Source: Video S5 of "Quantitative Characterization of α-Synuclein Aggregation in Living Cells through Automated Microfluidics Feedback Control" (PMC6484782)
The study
The authors use budding yeast (S. cerevisiae) making human α-synuclein from a galactose-inducible promoter, in a microfluidic chamber that holds cells in a monolayer, to study how inclusions form and go.

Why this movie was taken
It gives the example single cells for four conditions. Cells are pdr5-deleted (so drugs accumulate) and carry the disease mutant A53T α-synuclein fused to GFP. They were grown overnight in galactose to induce inclusions, then galactose was replaced by glucose, which shuts off expression (time 0 in the figure). Four pairs of panels, phase contrast left and GFP right: top left, untreated (6B); top right, rapamycin 100 nM, autophagy inducer (6C); bottom left, MG132 50 µM, proteasome inhibitor (6D); bottom right, PMSF 1 mM, used as autophagy inhibitor (6E). A small diamond probably marks the followed cell. Images every 5 min, 40× objective; clock 0 to 750 min. No scale bar; GFP display scaling is not stated.

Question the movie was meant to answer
After expression is shut off, what happens to the GFP signal, the inclusions and budding in the followed cell, and does this differ between treatments?

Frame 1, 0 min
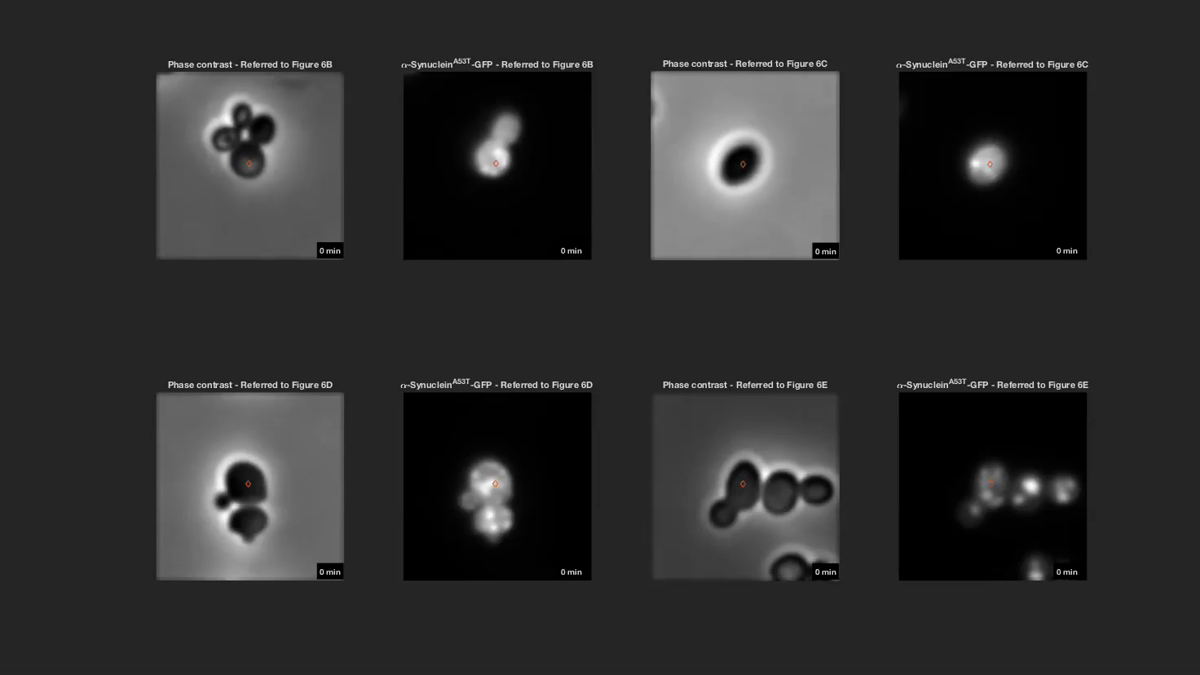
These budding yeast cells carry human A53T α-synuclein fused to GFP, a lipid-binding protein that in other yeast work goes to the plasma membrane and, at higher doses, gathers into cytoplasmic inclusions (PMC4496687). Galactose drove its synthesis overnight; glucose now represses the promoter, so the remaining signal should reflect mainly the existing stock, plus some late translation and GFP maturation. That stock can fall by proteasomal degradation, by autophagy into the vacuole, where proteases digest the cargo, or by dilution and partitioning into buds. Rapamycin should induce autophagy but also slows growth through TORC1; MG132 blocks the proteasome; PMSF inhibits vacuolar serine proteases, so it should stall the end of autophagy rather than its start.

All four followed cells begin loaded. The untreated cell has bright foci over a diffuse pool. Two of its neighbours show almost no GFP, but they are small, hollow-looking and pale inside in phase, so they are probably dead or empty rather than healthy low expressers. The rapamycin cell is unbudded, with one dominant focus near its edge and abundant diffuse protein. The MG132 cell holds many foci and has a small, dimmer bud-like neighbour; the PMSF cell has several foci, mostly peripheral, and a smaller attached cell with a focus of its own. Starting loads and division states therefore differ, and brightness cannot safely be compared between treatments.

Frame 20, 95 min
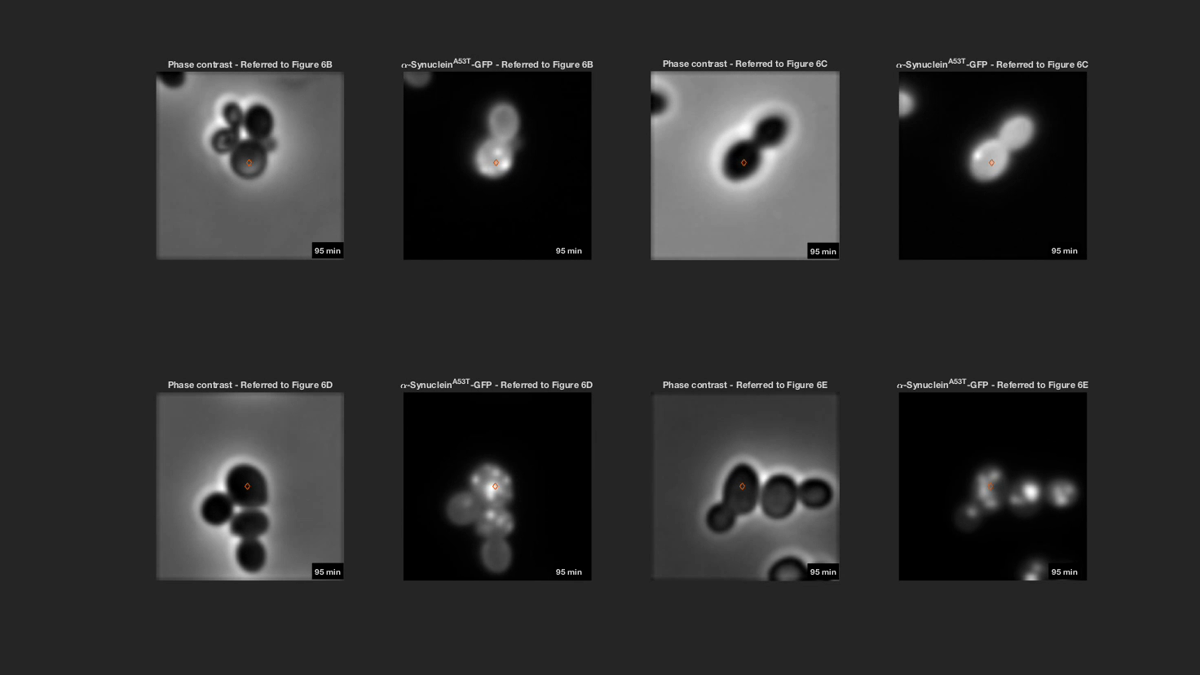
The cells respond to glucose by growing while mothers retain most inclusions and buds receive mainly soluble α-synuclein. The rapamycin cell, unbudded at first, pushes out a bud by about 50 min that is large by 95 min, so TORC1 inhibition has not blocked growth; it may be partial, or the cell had already passed Start. Its bud fills with diffuse GFP, while the mother's focus weakens against the surrounding pool, from about twice the pool at 50 min to barely above it at 95 min. That suggests loosening or clearance, though the uniform brightening, shared by a neighbour, probably reflects display rescaling rather than new synthesis.

In MG132, the small bud enlarges and the lower cell's bud grows. The lower bud carries diffuse GFP, but the first shows a weak focus from about 40 min. Retention in the mother is therefore strong but not absolute, unless that focus nucleated within the bud. Proteasome inhibition has not stopped budding.

The untreated cell keeps sharp foci above a dimmer diffuse pool, with a small bud-like bump beside it of uncertain parentage. The PMSF cell and its attached partner barely grow and keep their foci, suggesting slowed metabolism or toxicity beyond autophagy inhibition.

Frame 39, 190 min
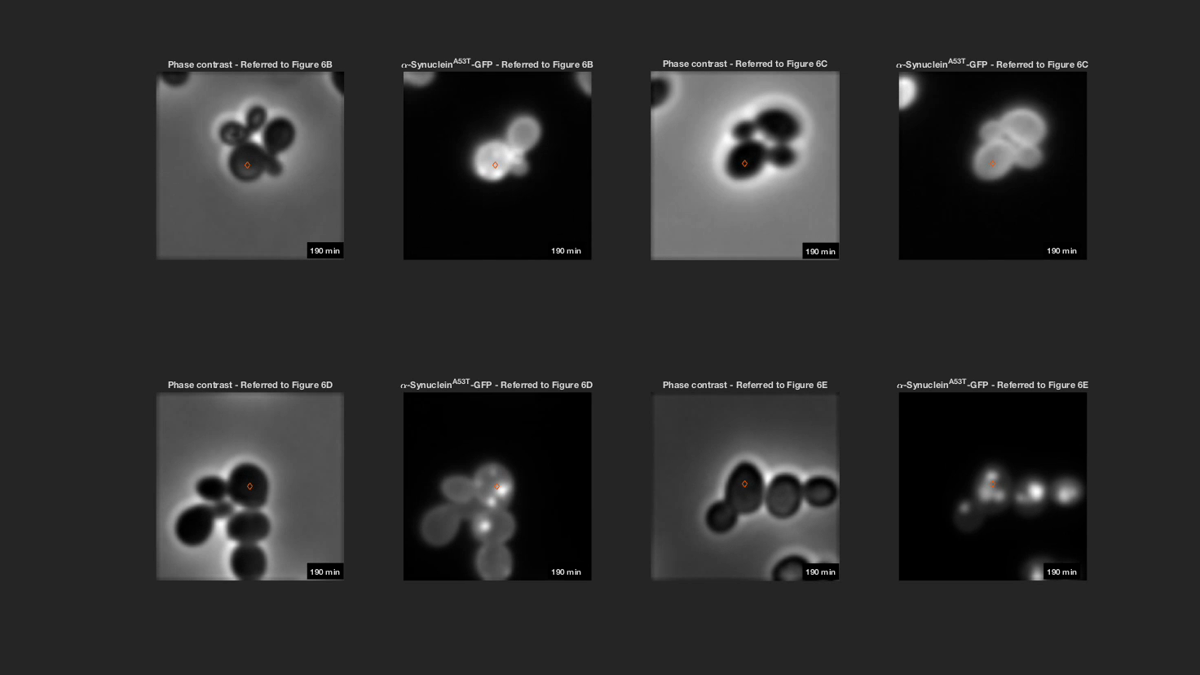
The growing cells repeat the cycle and pass soluble α-synuclein into new buds, so dilution can now account for some of the loss. In the untreated group, the uncertain bump is probably the followed cell's bud: it swells to a large bud by 120 min, just before the big neighbour leaves by 125 min, and another bud starts around 170-180 min. The mother still holds foci.

With rapamycin, mother and daughter each appear to bud around 170-180 min. Having already passed Start therefore cannot explain this growth, and any TORC1 inhibition is incomplete. The mother's distinct focus is gone by about 105 min and does not return, and the daughter shows a rim, consistent with free α-synuclein binding the plasma membrane. Autophagy, release from inclusions or both could do this.

In MG132, the followed cell and the one below drop from many foci to a few, sometimes larger. The older bud's weak focus fades by about 160 min, and newer buds carry diffuse GFP. Fusion or vacuolar clearance probably continues despite proteasome inhibition.

The PMSF cells make no new buds and keep their inclusions, though the followed cell's foci rearrange. This fits general arrest as well as blocked vacuolar degradation.

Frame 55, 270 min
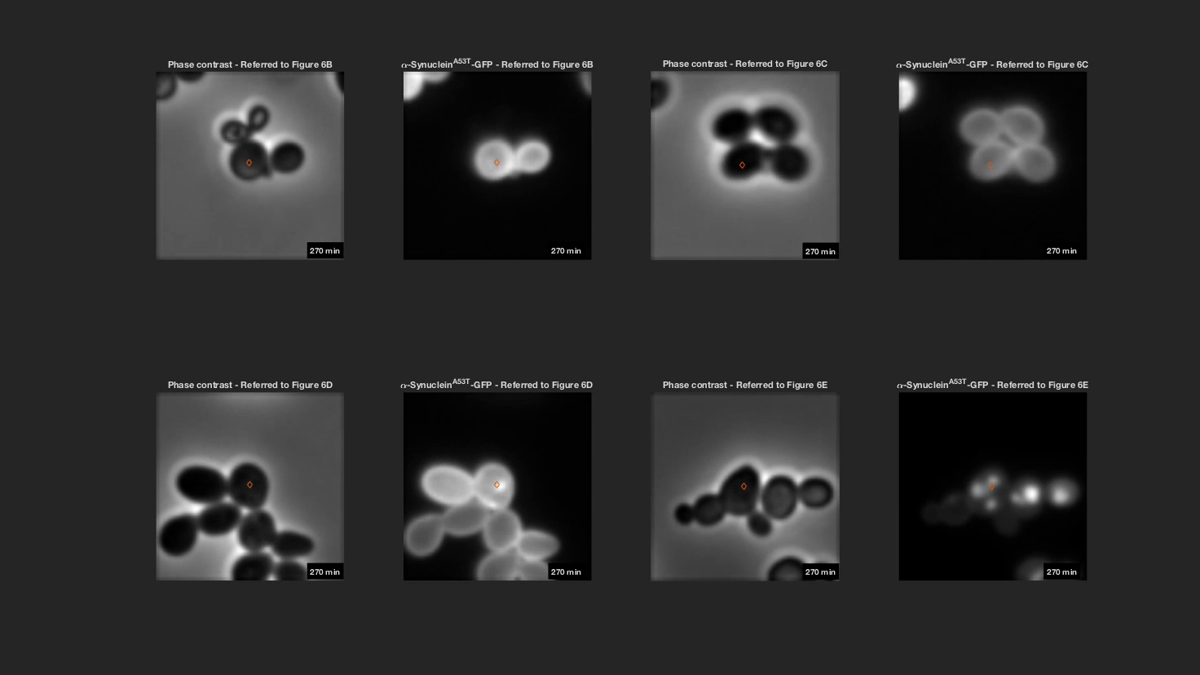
Inclusions now disperse or are cleared even without an added drug, while growth continues to dilute soluble α-synuclein. The untreated mother's foci, still sharp at 190 min, fade within about 20 minutes to a nearly uniform signal by 210 min. So fast a loss favours dispersal, or movement out of the focal plane, over slow dilution. Its bud then grows almost to mother size; its earlier large daughter has gone by 195 min. The rapamycin cells remain free of clear foci as both buds approach full size, so rapamycin's advantage is at most earlier loss.

With MG132, the lower cell's bright focus persists to about 240 min, then fades and is gone by 260 min, as a new bud grows. No comparable focus appears in that bud, favouring dissolution or vacuolar clearance over inheritance. The followed cell keeps one main focus and a smaller one at its edge. Diffuse GFP brightens across the group, probably through display rescaling as foci dim.

PMSF cells resume budding by about 245 min, so my suggestion of general arrest should become a delay. The partner loses its focus, but the followed cell keeps several, while the new buds hold only faint diffuse protein.

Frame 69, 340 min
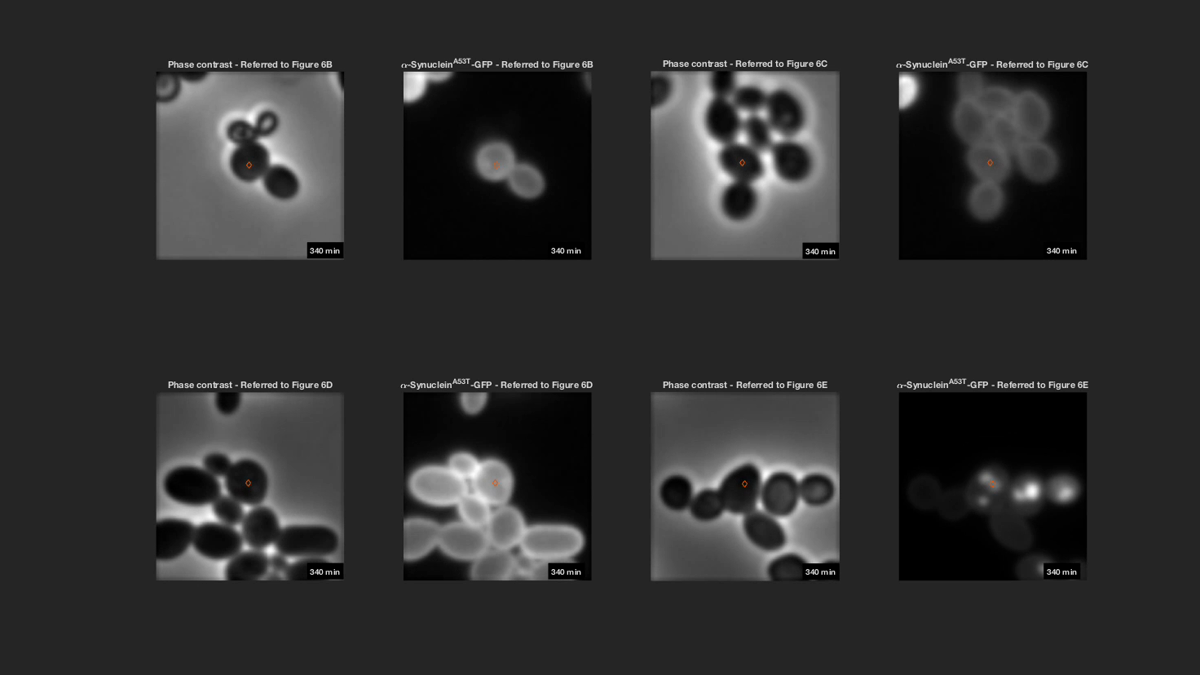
Continued growth now thins the remaining α-synuclein, with dilution the simplest explanation wherever inclusions have gone. The untreated mother starts another bud by about 270-275 min, and this bud is well grown by 340 min; its previous daughter is gone by 310 min, probably carried off by flow. Mother and bud dim together without clear foci. All the rapamycin-treated cells in the cluster seem to enter another budding round, nearly doubling their number, and their faint protein outlines the cell edge, consistent with membrane binding. That argues further against effective growth arrest.

In MG132, the followed cell's main focus moves toward its centre and fades by about 300-305 min, while the smaller edge focus weakens. A bright patch then gathers from about 310 min where a bud emerges minutes later, and lies at the neck by about 330-340 min. Overlap of bud and mother could produce it; so could residual inclusion material or α-synuclein on vesicles sent to the growing bud. The bud beyond the neck stays diffuse, so transfer of an inclusion is not shown. Proteasome inhibition, if effective, has only delayed loss in this cell.

With PMSF, the followed cell keeps several foci while the bud beneath it, probably its own, enlarges greatly yet stays faint. Persistence therefore cannot be explained by lack of growth alone; blocked vacuolar proteolysis is plausible. Two neighbours on the other side keep bright foci but barely grow.

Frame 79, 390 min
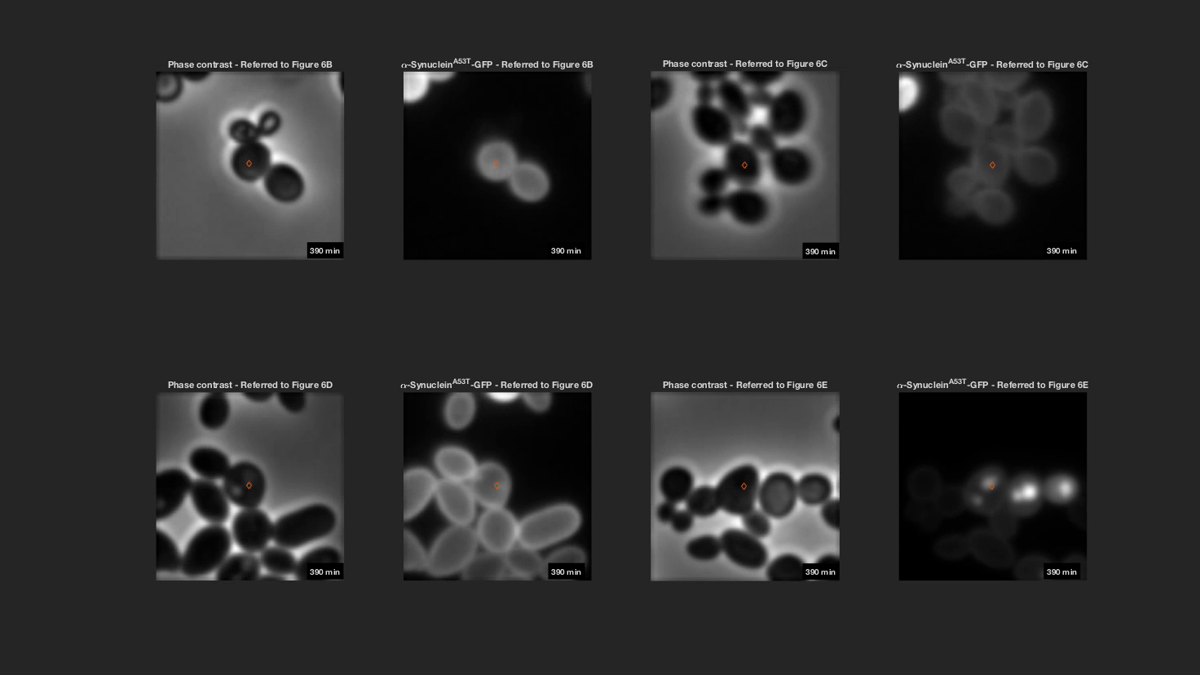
Division keeps thinning the remaining α-synuclein, and clear inclusions persist only with PMSF, where they now coexist with active growth. There, the outer two cells start buds at about 355-365 min, the daughter below buds by about 365 min, and a new bud, probably the followed cell's, appears beside it by 380-390 min. All are faint. The followed cell's two nearest foci merge by about 370 min into one main focus, and a smaller separate one weakens, so fusion and slow loss both continue. Its two bright neighbours make no clear buds and keep their foci. Retention therefore depends on the individual cell as well as the drug.

The untreated bud approaches mother size, while the rapamycin mother and daughter each seem to bud by about 375 min; both groups stay free of clear foci.

In MG132, the followed cell's small neighbours enlarge without foci. The group's abrupt dimming at 375-380 min, as a brighter cell enters the field, is probably display rescaling rather than sudden degradation.

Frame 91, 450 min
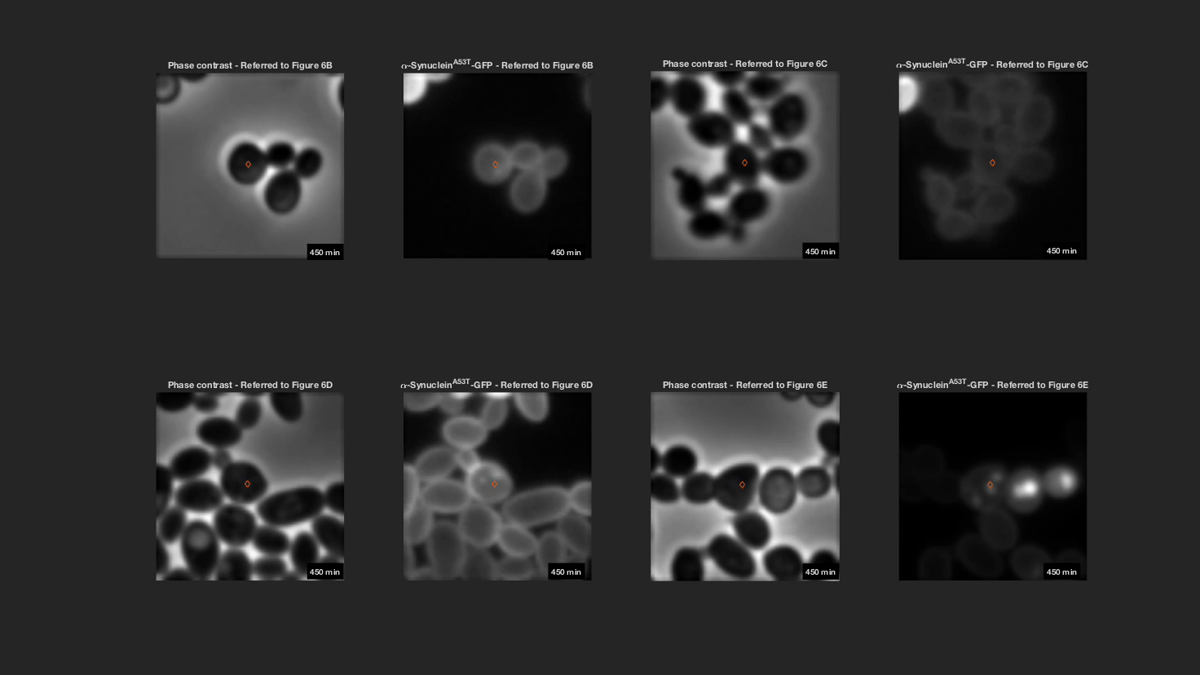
The last PMSF-treated followed cell to hold a clear inclusion now loses most of it. Its main focus weakens through the interval, leaving only faint puncta by 450 min, while the bud beside it enlarges with weak diffuse protein. Its two bright neighbours, imaged at the same display setting, stay bright, so this is a real relative loss: PMSF has delayed clearance here, not prevented it. Those neighbours scarcely grow and look pale in phase, so their retention may reflect poor health or arrest as much as blocked vacuolar proteolysis.

In MG132, the followed cell carries small faint puncta from about 400 min, so some aggregated or vesicle-bound protein remains. A bud emerges beside it by about 450 min, and its upper neighbour buds by 420 min, so division continues.

The untreated mother and daughter appear to bud nearly together around 420-430 min. For the mother this comes about 150 min after her last bud, against roughly 85-95 min for earlier rounds. The emerging buds at first look brighter than the mother, up to about 1.5-fold at 425 min, and by 450 min are about as bright. Overlap of the crowded buds probably contributes, although α-synuclein on membrane sent to young buds could too. The rapamycin cluster keeps budding, leaving faint rims.

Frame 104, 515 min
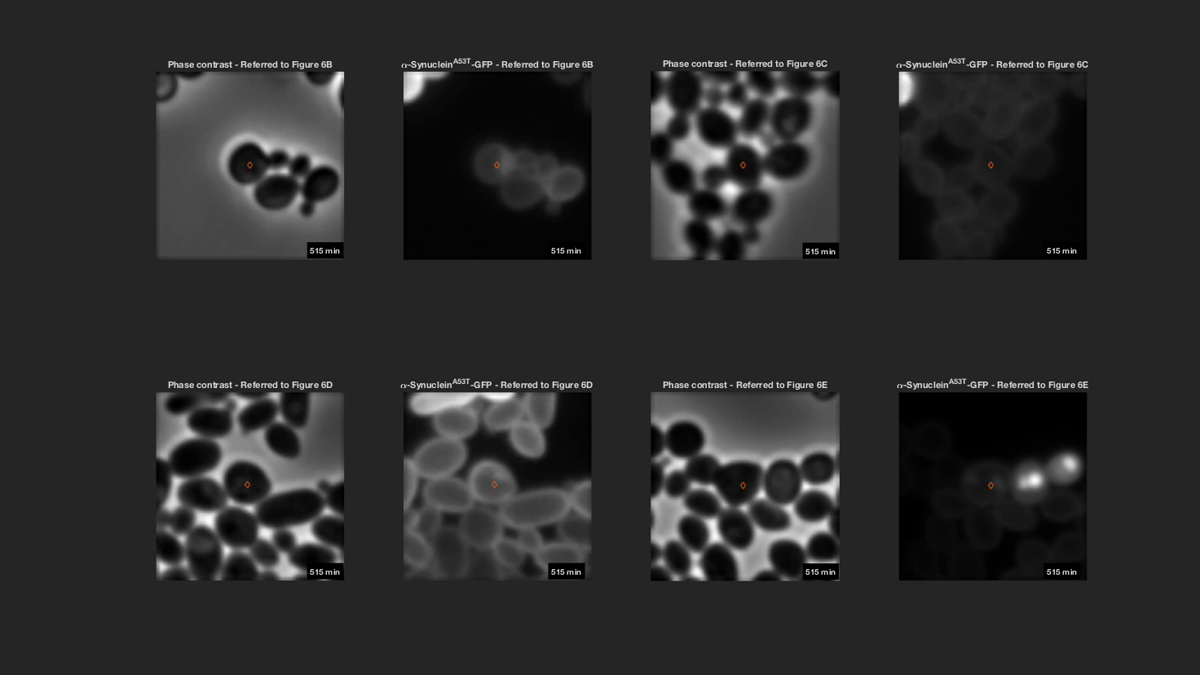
The cells keep thinning their soluble α-synuclein through division, but the untreated mother now regains a local concentration of it. From about 480 min a patch shows inside her on the bud side; once her matured daughter leaves, by 500 min, it stands at about 1.6 times the rest of the cell. New buds follow at once on this cell and its relatives, roughly 75-80 min after the last round. The patch sits beside the new neck, so bud overlap or vesicle traffic may contribute, but residual inclusion material is equally possible. Her relatives dim without foci.

The only very bright inclusions belong to the two poorly growing PMSF neighbours. In that group, two small buds appear by 460 min where the followed cell meets the cell below, probably one from each, and are large by about 505 min. They stay nearly dark, and the followed cell's last puncta fade to little above its faint pool. With the same drug and display, the bright neighbours keep their foci and enlarge little, so cell condition seems to matter alongside any block of vacuolar proteolysis.

The MG132 cell retains a faint punctum, whereas its neighbours show rims and diffuse signal, consistent with membrane-bound and free protein. Rapamycin-treated cells keep multiplying and fade further.

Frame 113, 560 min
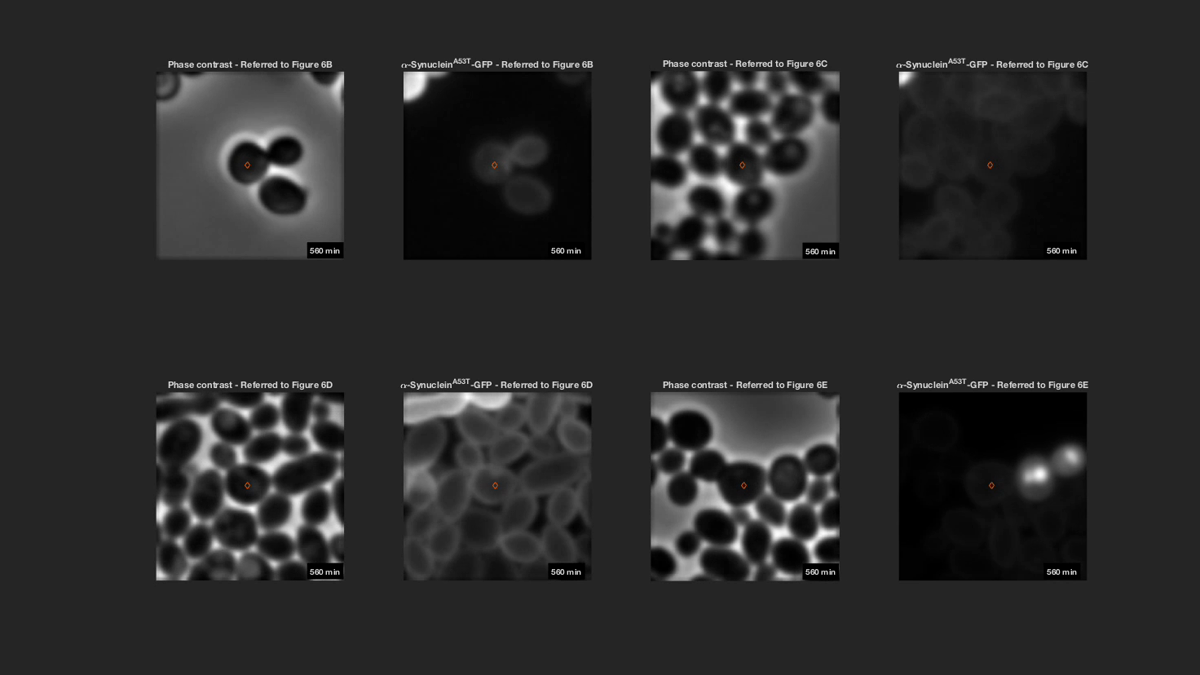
The cells are now mostly diluting a small stock of α-synuclein, but the untreated mother keeps part of hers in a focus. By 530-550 min it is compact, inside her and off the bud neck, at about twice the rest of the cell, so bud overlap alone no longer explains it. Inclusion material may have come back together or into the focal plane. Her bud grows from a small bud to a substantial daughter in 45 minutes and carries no comparable focus. Several relatives are present at 550 min but gone by 560 min, probably released and carried away by flow, so their GFP leaves with them rather than being degraded here.

In MG132, the followed cell appears to start a bud by about 530 min, which enlarges as the crowd packs around it. The cell's weak punctum merges into a faint pool and rim, while neighbours also dim. Continued budding makes dilution sufficient to explain much of this, and gives no sign of a lasting proteasome block.

With PMSF, the followed cell and its dividing relatives are almost dark. The larger bright neighbour's paired foci draw closer but remain two; neither bright neighbour grows much. Rapamycin-treated cells keep dividing and approach background.

